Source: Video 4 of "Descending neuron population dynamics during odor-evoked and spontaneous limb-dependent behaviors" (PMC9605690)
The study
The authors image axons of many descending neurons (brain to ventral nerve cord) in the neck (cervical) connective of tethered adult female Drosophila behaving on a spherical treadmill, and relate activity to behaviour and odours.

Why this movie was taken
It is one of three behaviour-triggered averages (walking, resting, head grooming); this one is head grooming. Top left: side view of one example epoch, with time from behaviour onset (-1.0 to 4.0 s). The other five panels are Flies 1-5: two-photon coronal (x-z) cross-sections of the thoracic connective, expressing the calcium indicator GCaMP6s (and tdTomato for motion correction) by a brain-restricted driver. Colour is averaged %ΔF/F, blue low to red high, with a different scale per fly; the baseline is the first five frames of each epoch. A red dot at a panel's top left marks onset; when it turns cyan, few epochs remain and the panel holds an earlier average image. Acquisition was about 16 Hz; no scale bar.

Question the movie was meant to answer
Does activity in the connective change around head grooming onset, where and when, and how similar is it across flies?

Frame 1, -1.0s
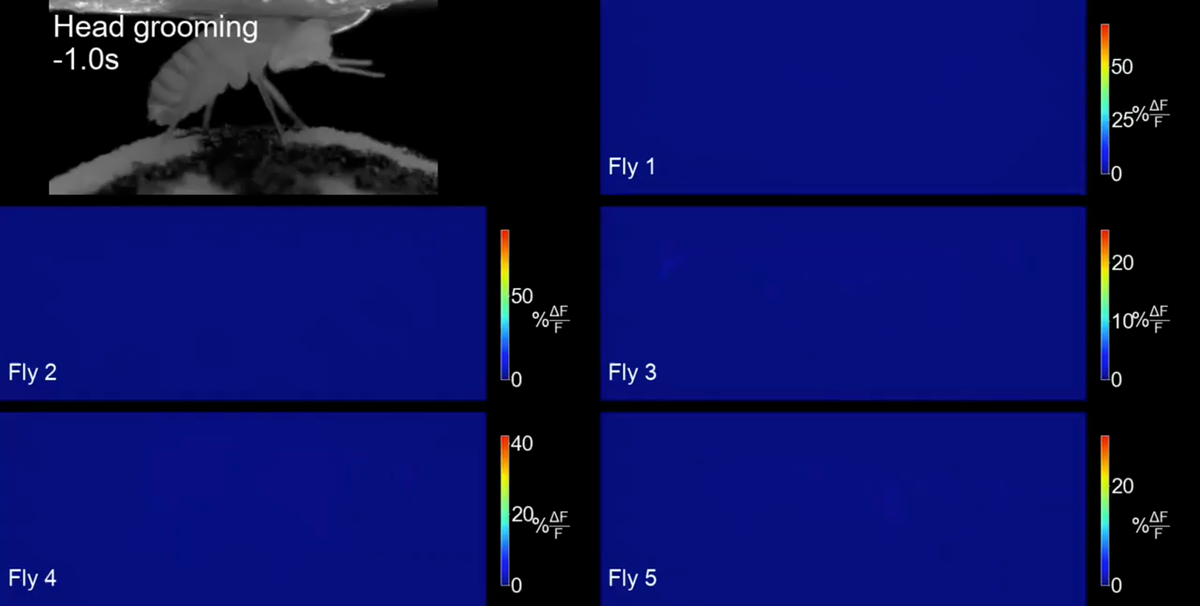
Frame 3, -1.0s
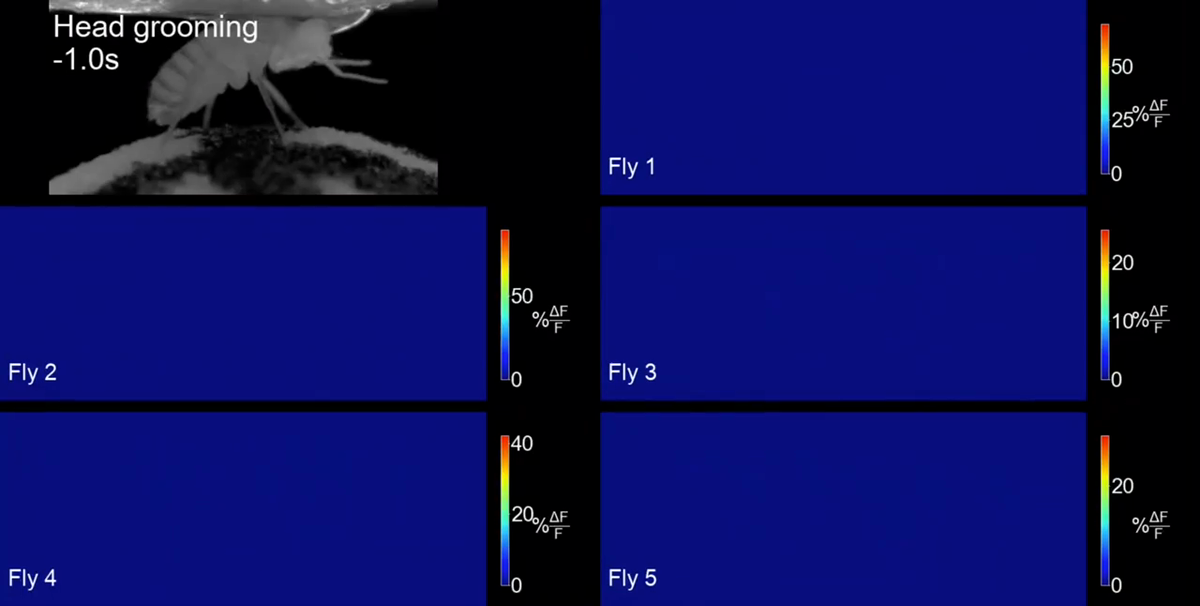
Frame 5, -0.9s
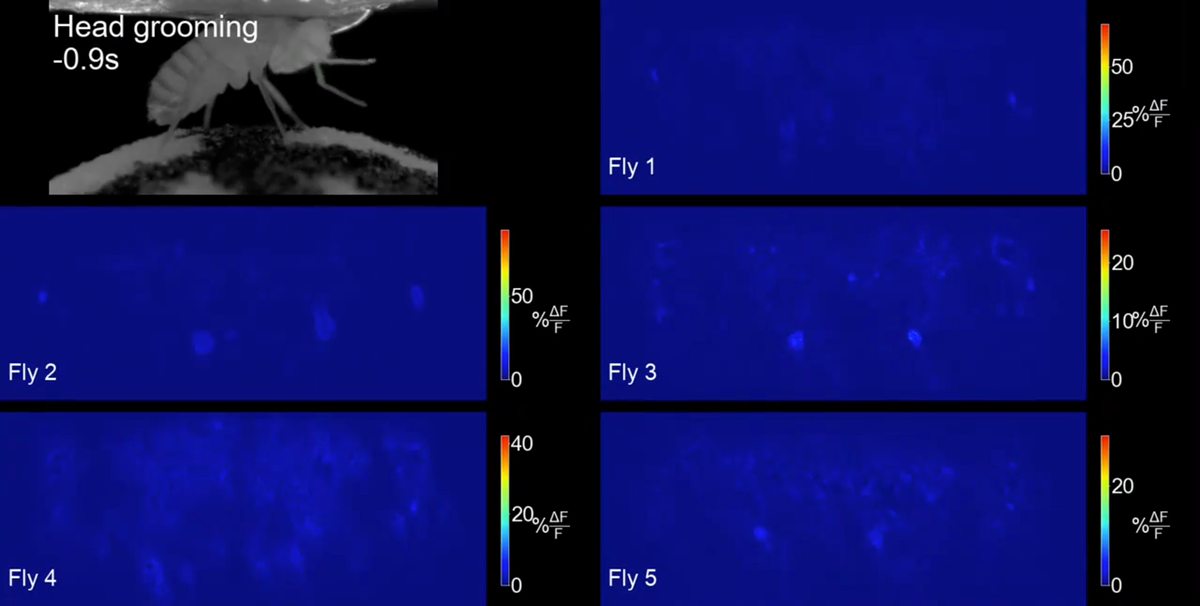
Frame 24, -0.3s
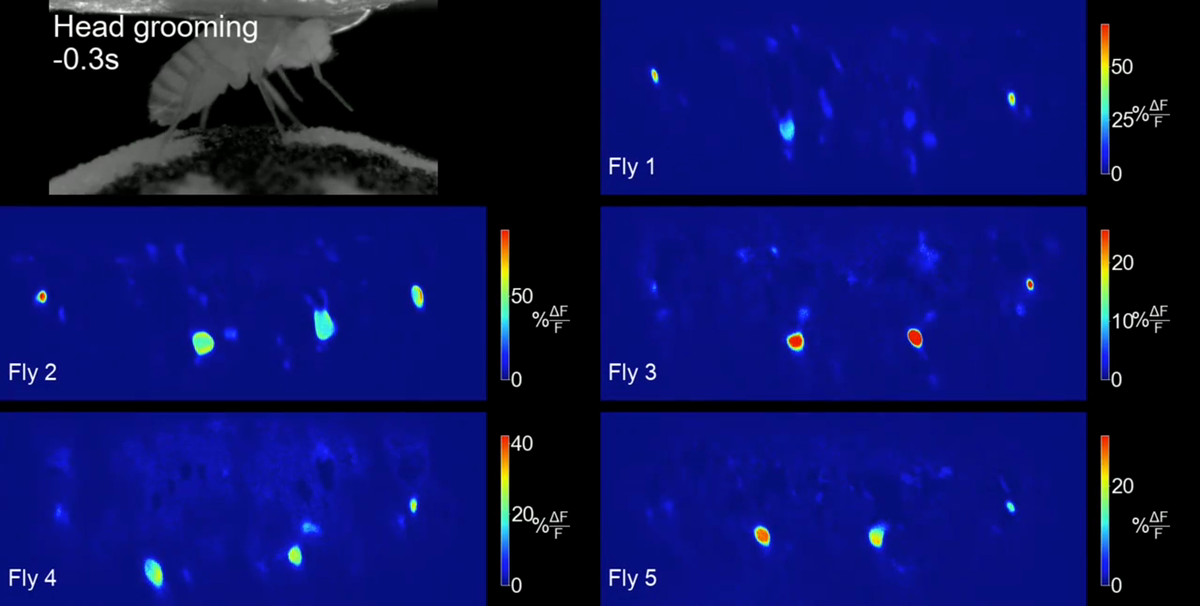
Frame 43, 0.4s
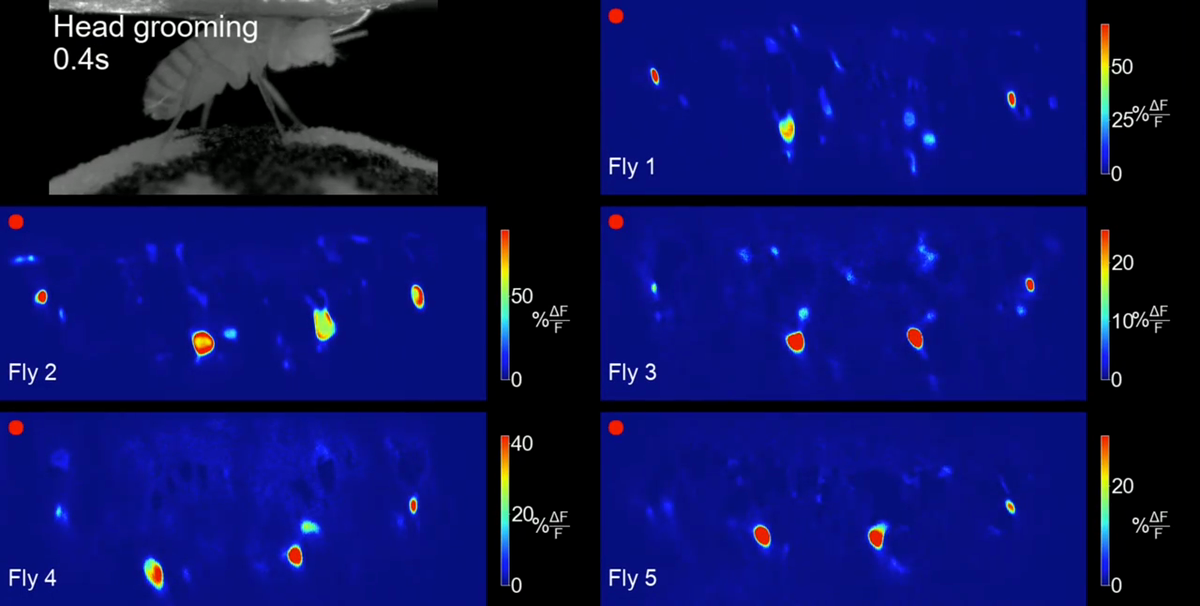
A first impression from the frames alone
Core axons ramp well before scored head-grooming onset and show no step at onset. Seen: the core spots brighten at fixed positions from the first maps that can leave baseline. They are near or at the display limit in Flies 3 and 5 by onset, with no obvious inflection when the onset marker appears. The example fly's forelegs already close and part before onset. Established: GCaMP6s lags firing, so the firing change comes even earlier. Inference: the lead could reflect antennal touch or foreleg rubbing missed by the behaviour scoring, a previous grooming bout, or a preparatory descending drive. If the medial pair is DNx01-like touch axons, a lead of several tenths of a second implies head contact before the scored behaviour.

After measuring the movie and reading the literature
Early rise before grooming may come from averaging
In averaged movies the neck axons linked to fly head grooming brighten up to a second before scored onset, but walking axons do the same before walking, and in the one continuous recording tested the main grooming axon rose only after onset in all three bouts that came long after earlier grooming, so the early rise is probably largely a product of how bouts were scored, chosen and smoothed, although one bout entered from walking did show a real-looking lead.

The decisive test, sorting every single epoch of all five flies by what came before, could not be run from these movies. The cause of the early rise is therefore inferred.

When a fly grooms its head, two large medial axons in the neck and a smaller lateral pair light up. The paper proposes that the medial pair are DNx01, touch-type cells of the antenna. The first reader saw them brighten well before scored onset, without a step.

That is really there. In 19 of 19 regions across five flies the rise fits a line starting near the middle of the baseline window, so its true beginning is hidden; 17 of 19 stand at 0.43-0.86 of their one-second value by onset. Slope rises after onset in only 4 of 19.

It is not peculiar to grooming. In the walking average, walking axons of 5 of 5 flies do the same, with medians of 0.41-0.61. A feature shared by different cells and behaviours points first to scoring, epoch selection or processing.

Video 1, a continuous recording of one fly at 30 frames per second (odour timing), has seven bouts. In 3 of 3 that came 15-27 s after earlier grooming and not directly from walking, the left medial axon was flat at onset and rose 0.6-1.0 s later. One of these came straight from leg rubbing, so rubbing alone does not produce the lead. In 3 of 3 bouts closely following another, the axon was already climbing. The paper excludes epochs with a similar event in the previous second.

Several results go against this account. Only one of the three chained bouts would pass that rule. The single bout entered from walking also led, and chaining cannot explain it. The five eligible bouts give a smaller mean lead (0.032 at onset, 0.332 at 2 s) than Video 4. The right medial axon in Video 1 shows a large lead from a chained bout, yet in Video 4 Fly 1 it leads least. Simulations with leads up to 0.5 s and any blur tried stay at or below 0.36, so jitter and blur are not enough; activity about a second ahead in part of the epochs is needed, although display clipping inflates some values.

The firm conclusion is narrow: the averaged ramp cannot be read as a fixed lead of the grooming axons, because it recurs in walking and is absent in 3 of 7 single bouts in one fly. I put about 60% on averaging, scoring and smoothing as the main source. Early head contact and preparatory drive remain open, chiefly for bouts entered from walking. The first reader's step from lead to earlier head contact is not established.

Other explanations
Denoising blur alone (10% as main cause). For: 30 frames used on each side, broad symmetric raw-denoised correlation; background noise only 0.7-1.1% and correlated over frames, though the text says 'raw' recordings. Against: no lead in 3 of 3 clean Video 1 bouts; late-starting axons; full-window blur of a step gives only 0.27. 
Head contact or other antennal stimulation before scored onset (20% as main cause, and could add to the best explanation). For: forelegs at head level at -1.0 s in the one example epoch; medial axons follow contact side in Video 5 and answer puffs without grooming; in the walk-preceded bout the forelegs reach head level about 0.4 s before the label. Against: that axon was rising about 1.2 s before the label, before the legs were seen at the head. Leg rubbing by itself is not enough: the bout at frame 1603 came straight from rubbing, with 15 s since grooming, and had no lead (-0.02 at onset). 
Preparatory descending drive (10%). For: ramp in all five averages; the walk-preceded bout (1 of 7); in Video 5 row 1 the left axon creeps from 0.03 to 0.15 of scale before the first simulated collision, which blur or missed contact could also give. Against: absent in 3 of 3 clean bouts; contact-side specificity. 
Decay from an earlier bout: would lower the trace; only an ongoing rise can contribute. 
Drift or splicing (<2%): fixed spots with different start times.

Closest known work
Nearest: PMC9605690 (source, opened): same axons and data, with encoding and contact sensitivity; onset timing not discussed in what I read. 
PMC6197219 (Chen 2018, passages opened): same preparation; moonwalker descending neurons active before backward ball rotation, yet the authors say ~1 s decay prevents establishing whether signals precede behaviour. Same caution; different cells, behaviour and event alignment (aligned to neural events). 
PMC4599031 (Hampel 2015, passages opened): antennal grooming circuit with descending neurons sufficient for grooming; no DNx01 timing seen in the passages read. 
PMC10168698 (abstract only): brain activity tied to walking bouts. PMC7652415 (abstract only): antennal subpopulations that elicit grooming. 
What is left as new: only a caution on reading lead time from these averages, plus one unexplained walk-preceded bout.

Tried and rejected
Panel-wide brightness: rejected. Clipping as sole reason for no step: rejected; unclipped pixels in 14 of 19 ROIs keep similar slope, and two Fly 2 ROIs slow even there. Blur of a step at onset as sole cause: too small in simulation. Video 5 as a lead test: collisions are simulated, on any head part, no scored onset. Left lateral ROI in Video 1: flat at 0.03, misplaced, not used. Unexplained: all four Fly 2 grooming axons rise after resting onset (0.39-0.66 of a ~12% scale at 1 s). First label clustering confused walking and posterior movement; redone in a check, but walk/posterior labels there remain rough. First script failed.

